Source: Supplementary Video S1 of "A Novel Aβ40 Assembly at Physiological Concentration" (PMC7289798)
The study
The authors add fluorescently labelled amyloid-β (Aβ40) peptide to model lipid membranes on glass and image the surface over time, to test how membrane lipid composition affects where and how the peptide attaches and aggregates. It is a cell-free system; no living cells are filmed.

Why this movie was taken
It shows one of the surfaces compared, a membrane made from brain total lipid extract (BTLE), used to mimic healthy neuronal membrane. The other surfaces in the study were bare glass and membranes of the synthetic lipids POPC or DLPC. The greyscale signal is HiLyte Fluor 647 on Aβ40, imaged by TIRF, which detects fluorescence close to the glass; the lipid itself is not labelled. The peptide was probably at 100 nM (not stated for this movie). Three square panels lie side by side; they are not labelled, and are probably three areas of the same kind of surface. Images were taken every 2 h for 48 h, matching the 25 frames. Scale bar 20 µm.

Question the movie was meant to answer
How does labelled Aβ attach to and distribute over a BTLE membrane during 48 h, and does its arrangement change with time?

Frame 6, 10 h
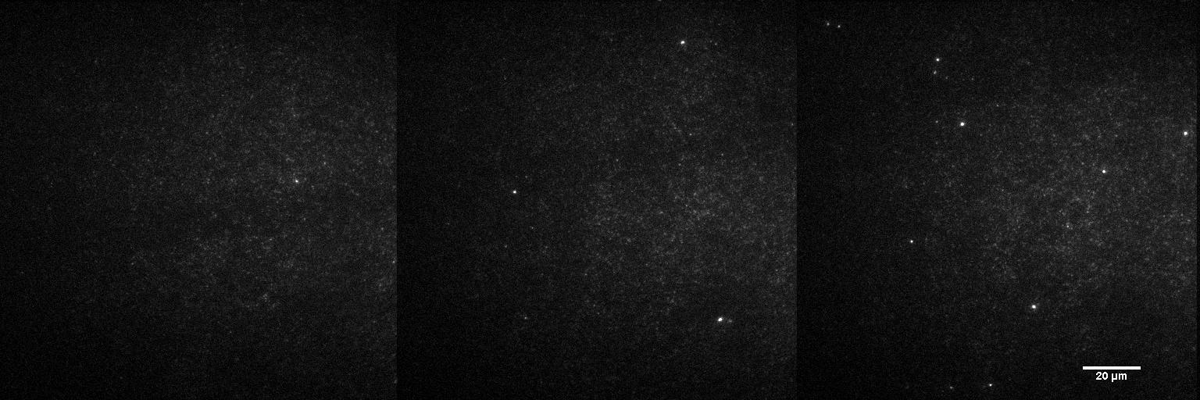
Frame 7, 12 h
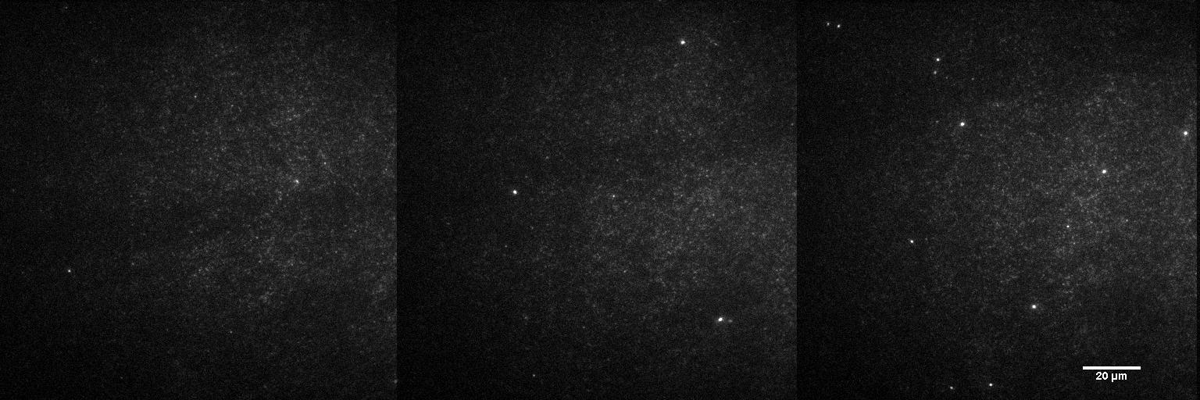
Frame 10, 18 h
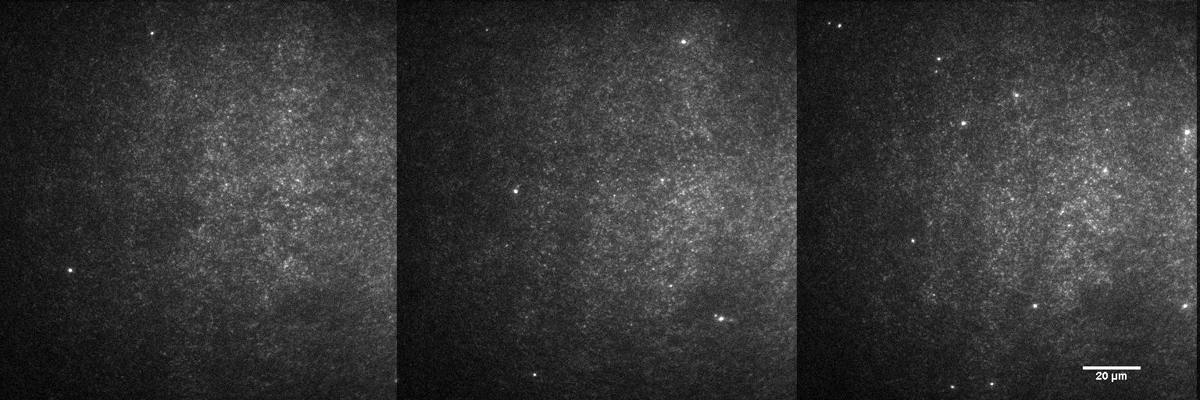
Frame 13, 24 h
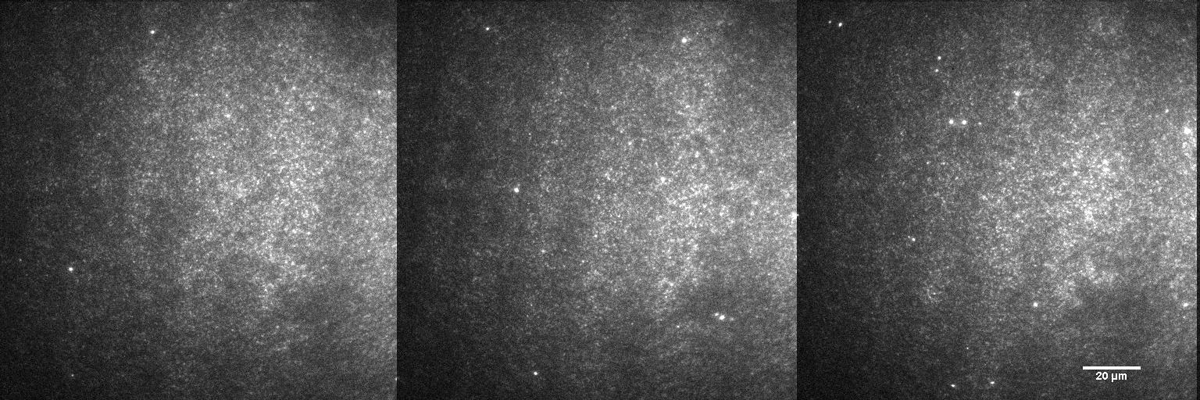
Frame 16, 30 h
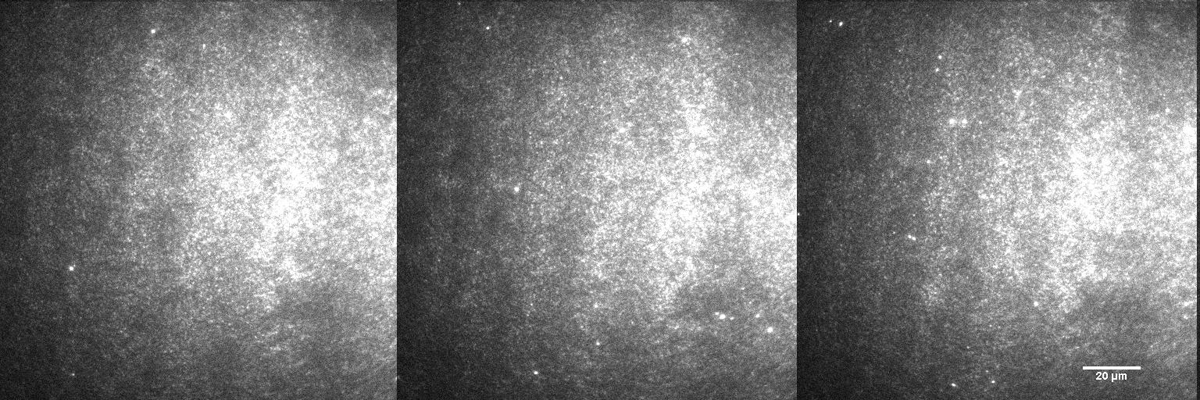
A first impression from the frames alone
Aβ loads after a lag, then almost linearly for many hours, as a fine layer over the whole BTLE surface. Frames: the film barely brightens to 10 h, accelerates from about 12 h, rises almost linearly from about 16 to 32 h, then levels off, together in all three areas. Established knowledge: simple adsorption of a dilute peptide to fixed sites is normally fastest at the start and then slows. Inference: a lag followed by constant uptake suggests that peptide or bilayer must change first, through cooperative recruitment, slow insertion or remodelling that exposes sites, or supply of binding-competent oligomers formed in solution. The layer gains far more signal than the compact aggregates, so the brain-lipid membrane acts mainly as a distributed sink.

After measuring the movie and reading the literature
Alzheimer's peptide coats brain-lipid surface after ten-hour delay
In one movie (three of three areas), labelled amyloid-β barely collects on the brain-lipid surface for about 10 hours, then builds up as a fine layer at a nearly steady rate until about 32 hours and dims slightly, but the movie cannot say whether the delay comes from the peptide, the membrane peeling off the glass, or slow delivery of peptide.

The cause of the delay described here cannot be tested with this material: lipid is unlabelled, bare glass is not filmed, and the three areas come from one movie, perhaps one well.

What is seen is firm. When labelled amyloid-β meets open binding sites, signal should rise fastest at first. On the brain-lipid surface, in 3 of 3 areas and 90 of 90 tiles, it does not. In a zone essentially free of clipping the film gains under 1 display unit per hour up to 10 h, then about 6.5-6.8 from 16 to 32 h, nearly straight, with extrapolated onset near 12 h. The first reader was right, except that the film does not simply level off: it peaks at 34-36 h and falls about 15%.

The rise is not made by the display. Early bright spots hold steady, within noise, while film beside them grows severalfold, though many spots in the brightest zones are swamped and fade. The film is attached: after drift correction its grain persists, r up to 0.78, and differs between areas. Broad stripes are shared and are illumination. Compact spots carry about 2% of signal or less, a low estimate because of clipping. In 2 of 3 areas a faint streak starts at 70-80% of its surroundings and catches up between 16 and 34 h; in the third the change is weak.

Why it is delayed is open. Simple adsorption fits badly, but nucleation-like, hinge and diffusion curves all fit. After onset the rate rises only slightly while film grows nearly fourfold, and new signal does not favour existing grains, which argues against self-templating; grain contrast growing faster than random deposition argues the other way. The closest in-paper parallel is DLPC after about 40 h, where a fine film spreads but leaves membrane-patch shapes dark; the authors suggest detached lipid and exposed glass. The same on brain lipid is inference, and no such patch shapes are seen there. Slow delivery in an unstirred well could give a lag of 6-12 h on assumed values, though the fitted time is too long and DLPC received peptide within 2-4 h.

So 'brain-lipid membrane acts as a sink' is not shown; the sink may be glass. The paper uses this movie only to say oligomers are spread randomly and plots no brain-lipid kinetics. Slow aggregation on bilayers is known, as is disruption of total brain lipid by Aβ40 (from a review). What is left as new is one load curve. The next test is labelled lipid beside a bare-glass well, both mixed after adding peptide.

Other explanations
A. Cooperative or templated Aβ assembly on intact bilayer, or slow supply of oligomers (about 25%). For: lag and acceleration to about 16 h are typical of nucleation; 10 nM Aβ42 aggregates become abundant on bilayers only after hours; grain covariance grows as mean to the power 1.36-1.51, above 1.0 for purely random deposition; a sigmoid (Avrami) curve has the lowest AIC. Against: from about 25 to 95 units of film the rate rises only from about 4.3-4.5 to 5.5, not in proportion; increments are not at existing grains; stock was at least 75% monomer, the rest up to tetramer.
B. Delivery through an unstirred well (about 25%). For: 400 µl wells, no mixing mentioned; assuming 5 mm depth and D 100-200 µm2/s, the diffusion time-lag is 6-12 h; the diffusion curve fits well (RMSE 0.012). Against: the free fit needs L2/D of 162 h against an expected 35-69 h, and the film stops abruptly; S2 loops form by 4 h and Supplementary Fig. 5 saturates by about 2 h; convection usually mixes such wells. Different pipetting is not excluded.
C. Illumination, focus or display change (about 5% for the rise). Against: steady spots and persistent grain. It stays open for the late fall, where bleaching, quenching or desorption are also possible: the selected spots dim to 0.66 by 48 h.
D. Simple adsorption to fixed sites (under 5%): poor fit. About 5% is left for causes not listed.

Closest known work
PMC7289798 (source, opened): the same movie, and a delayed film on DLPC with a glass-exposure explanation; no BTLE kinetics.
PMC7036922 (nearest other paper, opened in passages): 10 nM Aβ42 on POPC/POPS bilayers by time-lapse AFM; aggregates build up gradually over 5-9 h. Same: delayed build-up on bilayer at low concentration. Differs: Aβ42, AFM blind to monomers, 9 h or less, no damage seen, no steady-rate film. Left as new: only the 48 h load curve of Aβ40 on brain lipid (10-12 h lag, about 20 h near-linear rise), from one movie.
PMC3585431 (review, opened in passages): reports Yip & McLaurin AFM of Aβ40 on total brain lipid extract, with partial insertion, fibres, holes; no surface-load curve there (original not opened).
PMC4726094 (opened in passages): Aβ with gold nanoparticles on total brain lipid bilayers at 6 and 48 h; no continuous uptake seen in those passages.
PMC8291482 (not opened, search extract only): cooperative α-synuclein binding to a supported bilayer by TIRF; different protein.

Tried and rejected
Display rescaling and lamp drift as cause of the rise: rejected from spots of steady brightness. Solution haze for the film after 12 h: rejected from persistent grain. Common coarse stripes as biology: rejected, same in every panel. First grain-turnover curve was spoiled by about 10 px drift and redone after registration. First streak boxes were misplaced and redone. Panels as edge-overlapping tiles: no match (r about 0.1), with no positive control, so not decisive; panels may be one well. Absolute film brightness in S2: unusable, frame mean held at 85-88 throughout.

